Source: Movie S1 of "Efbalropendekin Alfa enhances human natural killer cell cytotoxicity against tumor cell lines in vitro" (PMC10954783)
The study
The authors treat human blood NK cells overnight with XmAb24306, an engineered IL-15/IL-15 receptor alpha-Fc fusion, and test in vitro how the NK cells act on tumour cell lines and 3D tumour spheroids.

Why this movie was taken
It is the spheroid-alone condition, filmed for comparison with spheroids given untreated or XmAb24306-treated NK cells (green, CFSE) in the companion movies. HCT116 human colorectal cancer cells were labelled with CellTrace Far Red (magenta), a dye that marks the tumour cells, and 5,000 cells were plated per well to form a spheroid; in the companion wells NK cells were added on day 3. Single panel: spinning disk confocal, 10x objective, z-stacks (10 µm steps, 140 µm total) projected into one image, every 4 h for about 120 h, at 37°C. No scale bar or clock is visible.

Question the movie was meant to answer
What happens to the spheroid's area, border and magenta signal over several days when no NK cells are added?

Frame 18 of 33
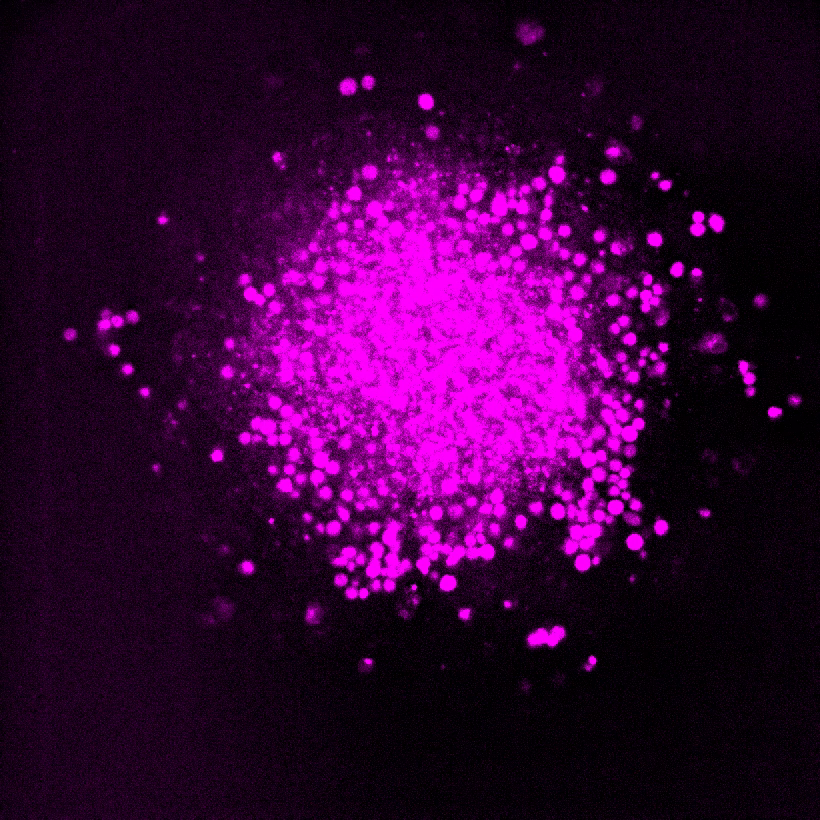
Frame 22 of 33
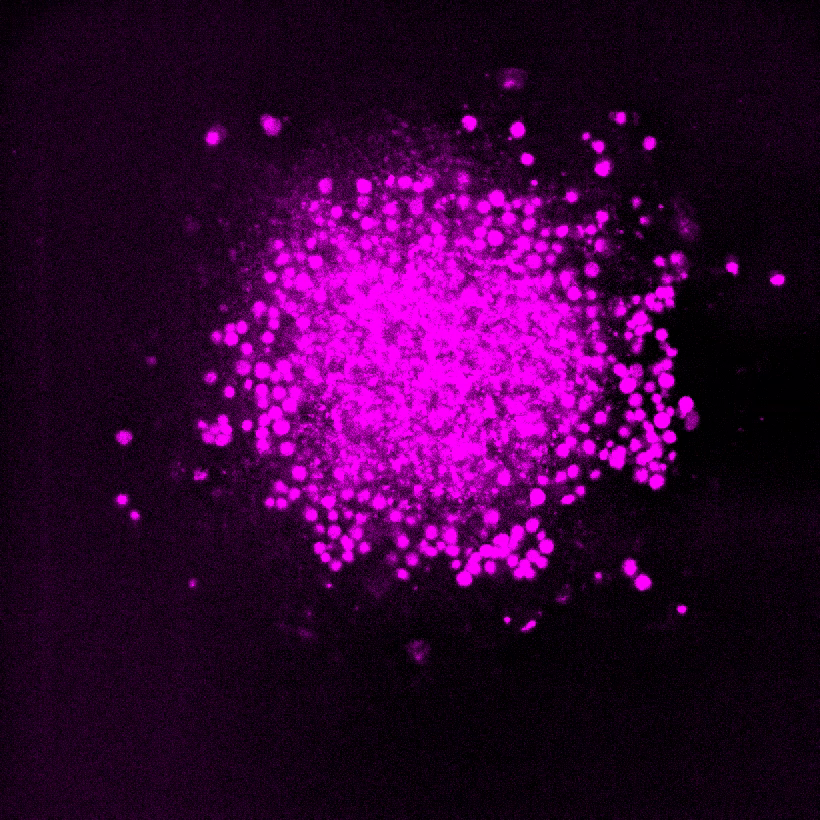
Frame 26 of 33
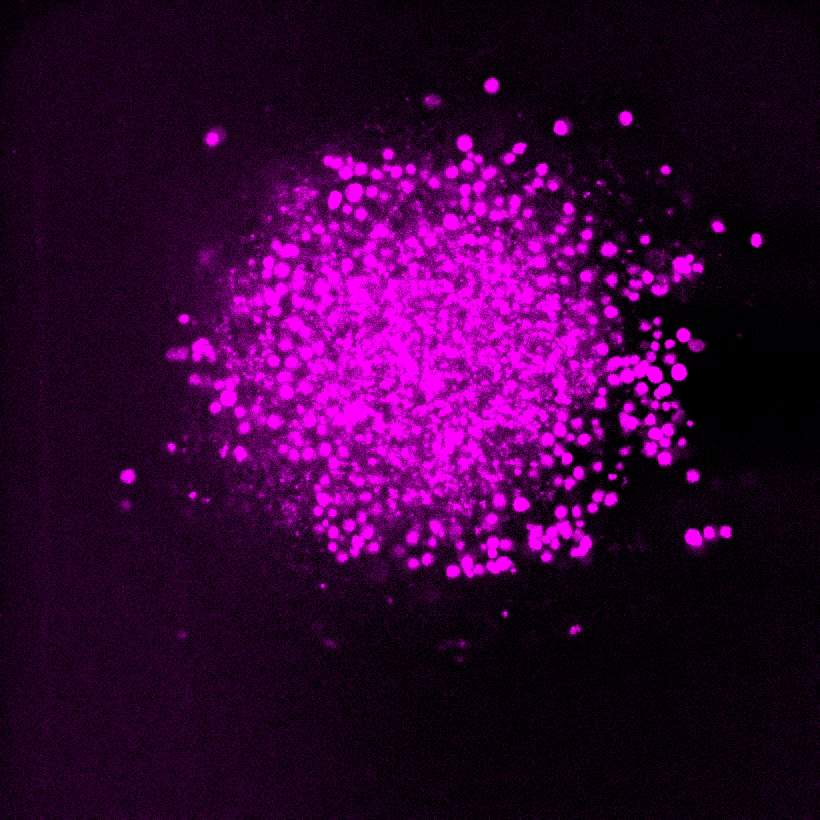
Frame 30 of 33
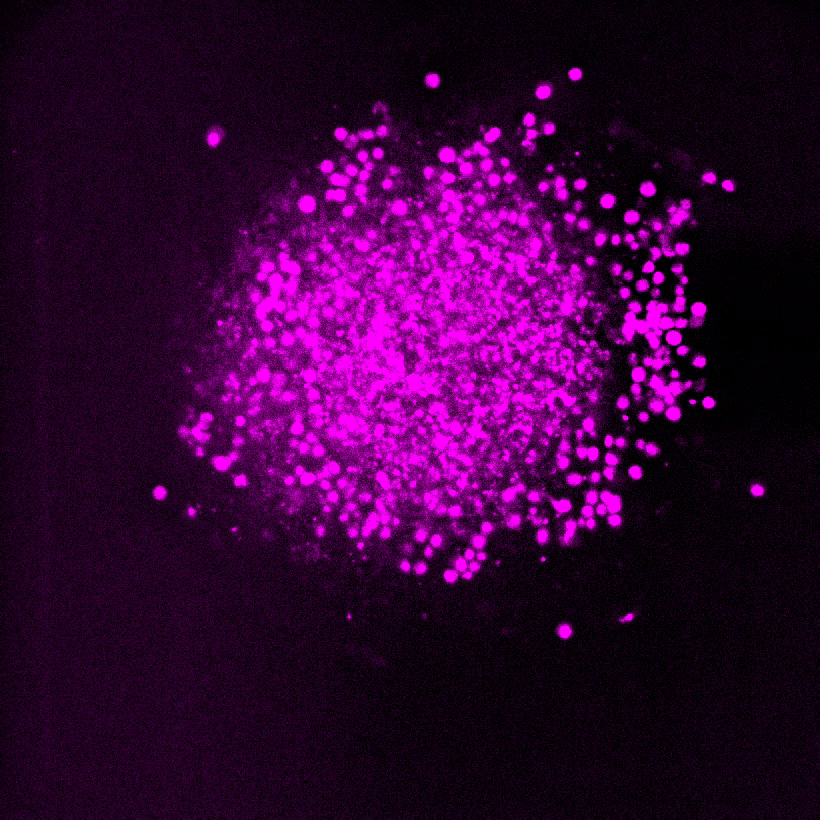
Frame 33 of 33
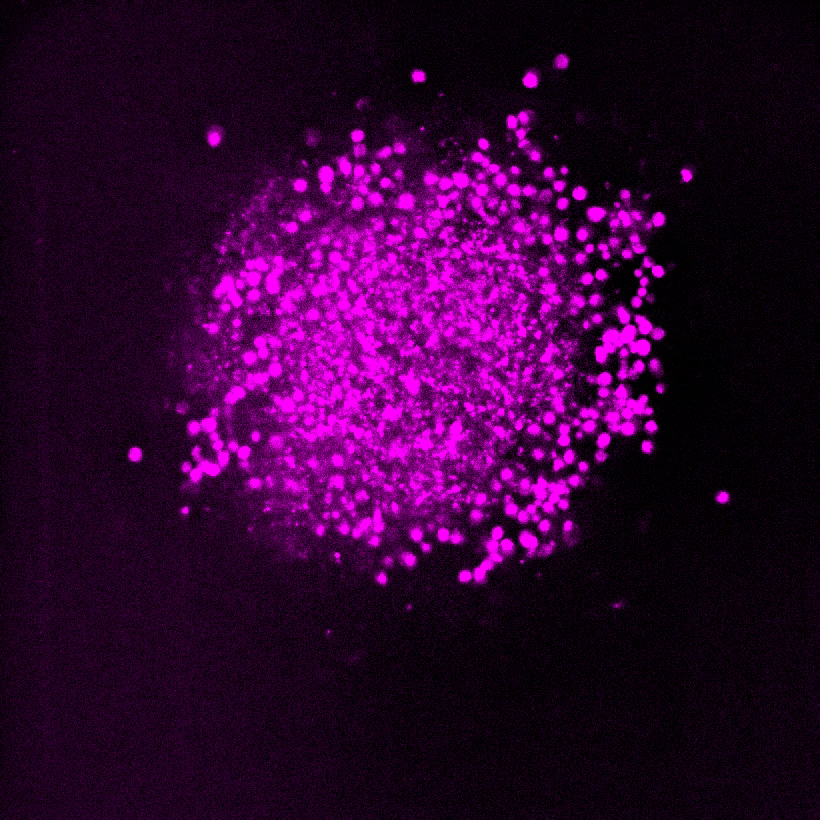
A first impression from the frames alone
The fading core resolves into grains clearly smaller than the belt cells. Seen: as the core loses its continuous saturation, the close-ups show densely packed labelled grains, many of them visibly smaller than the smooth round cells of the belt beside them. The notes call the core grainy but do not treat grain size as evidence. Established: CellTrace stays bound to protein, so dead cells and their fragments can keep it, while plain dilution by division should leave dimmer bodies of cell size. Inference: the core may contain shrunken or fragmented dead cells, or dye gathered into lysosomes or engulfed debris, so its decline may be partly death or dye repackaging. Depth blur and partial saturation could also shrink apparent size, because only the brightest part of a deep cell passes the display range.

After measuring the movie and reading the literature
Grainy core: small grains may be overexposure effect
The middle of one filmed tumour ball turns grainy late on, but overexposure of the bright edge cells can make the grains look too small by comparison, so the film cannot show whether core cells are truly small, shrunken or dying.

What cannot be tested comes first: the movie holds only clipped projections, with no unsaturated slices, matched depth or death stain. The cause of the grains is therefore untested.

An HCT116 spheroid left alone for five days loses dye signal from its rim and then, from about frame 20, its saturated centre breaks into grains. The first reader thought them smaller than the bright round belt cells and asked whether they are dead or fragmented cells.

The graininess is real in this one spheroid. Saturated pixels in the central square fall from 35% at frame 16 to 10% at frame 33, and close-ups show small bodies beside large smooth ones. Median size is smaller in the core than in the belt in 2 of 4 frames, but bodies below 7 px are commoner in the core in 4 of 4.

The eye's comparison is nevertheless unsafe. Belt cells are clipped at the display ceiling. A simulated 10 px cell measures 7.6 px when unsaturated and 11.6 to 13.2 px when about four to nine times brighter, enough to span the gap. With bodies restricted to one contrast range, medians are about equal in 3 of 4 usable frames, although this leaves out the bright belt cells.

Several results go against a pure display effect. Among unsaturated bodies the core is smaller in 4 of 4 frames. Simulated crowds of 13 px cells yield almost no small bodies, and large belt cells pasted into the core stay large when recovered. I therefore put the display explanation at about 50%, truly small living cells at 25% and dead or fragmented cells at 15%.

Timing does not decide. Small grains exist in frames 2-10. In the dimmer brightness band early grains are smaller than late ones; in the brighter band small grains become commoner late. Video_2's core also turns granular and its bodies shrink from 13.5 to 8.3 px, with NK cells as a confounder; Video_3 cannot be tested.

The paper reports area and total dye, which stays near 0.9 without NK cells; Figure 2A shows the centre darkening without comment. HCT116 spheroids are known to have propidium-positive centres by day 7, so core death at this age would be ordinary. Conclusion: the texture is confirmed; what it means cannot be told from this movie, and the perceived size difference is at least partly exposed to a display artefact.

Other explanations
None of these could be tested without nuclear, death or lysosome stains. 
(1) Truly smaller, compact, living core cells that keep dye because they divide little: about 25%. For: the four-of-four unsaturated result and the simulation; cells in clusters are smaller than single cells (PMC13588007); a quiescent-enriched spheroid fraction had its major volume peak at 1200 against 2200 cubic micrometres (PMC2001656). Against: contrast-limited medians about equal; only 5% nuclear volume difference between HCT116 core and edge, as cited in PMC13588007. 
(2) Shrunken or fragmented dead core cells: about 15%. For: same size evidence; Figure 2A No NK centre darkens at 72 and 120 h; HCT116 spheroids have PI-positive centres by day 7 (PMC6646385), and the movie covers about days 3-8; Video_2 grains shrink. Against: small grains exist early, total dye stays near 0.9; darkening can be thickness. 
(3) Dye in lysosomes or engulfed debris: about 5%; core bodies are near the size of NK cells (7 px) if scale is shared, but finer grains are not excluded. 
(4) Overlap of belt-size cells in projection alone: about 3%; simulation and pasting did not produce it, though only 20-39 of 60 pasted cells were recovered. 
(5) Noise: about 2%; detection height is about five times smoothed noise estimated from a check.

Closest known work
Nearest: PMC6646385 (opened): HCT116 spheroids with a PI-positive necrotic centre by day 7 and depth-limited confocal imaging; same cell line and age, but no CellTrace and no grain size. What is left as new: only the grain-size comparison, which this movie cannot settle. 
PMC13588007 (opened): cell and nuclear volumes fall on forming clusters; cites 5% nuclear volume difference between HCT116 core and periphery; other lines and true 3D segmentation. 
PMC2001656 (opened): quiescent and proliferating spheroid fractions, similar medians in the abstract but reversed volume peaks; mouse cells, dissociated. 
PMC11637012 (opened): cleaved caspase-3 high in spheroid cores; no dye retention. 
PMC5334646 (opened): wider nuclear spacing in T47D cores, no correlation of density with nuclear volume. 
PMC7455028 (abstract only): rim proliferation and necrotic core.

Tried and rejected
A Laplacian blob detector was dominated by noise-scale detections and was replaced by prominence-based peaks. One combined script returned no output and was split. Simulated crowding and pasted belt cells did not create small bodies, so overlap alone is unlikely; both results also count against a pure display explanation. Steady shrinkage of grains in this movie was not established: the two brightness bands disagree. Not runnable: unclipped brightness of belt cells, matched depth, nuclear or death stains. Micrometre sizes are not given because the movie has no scale.

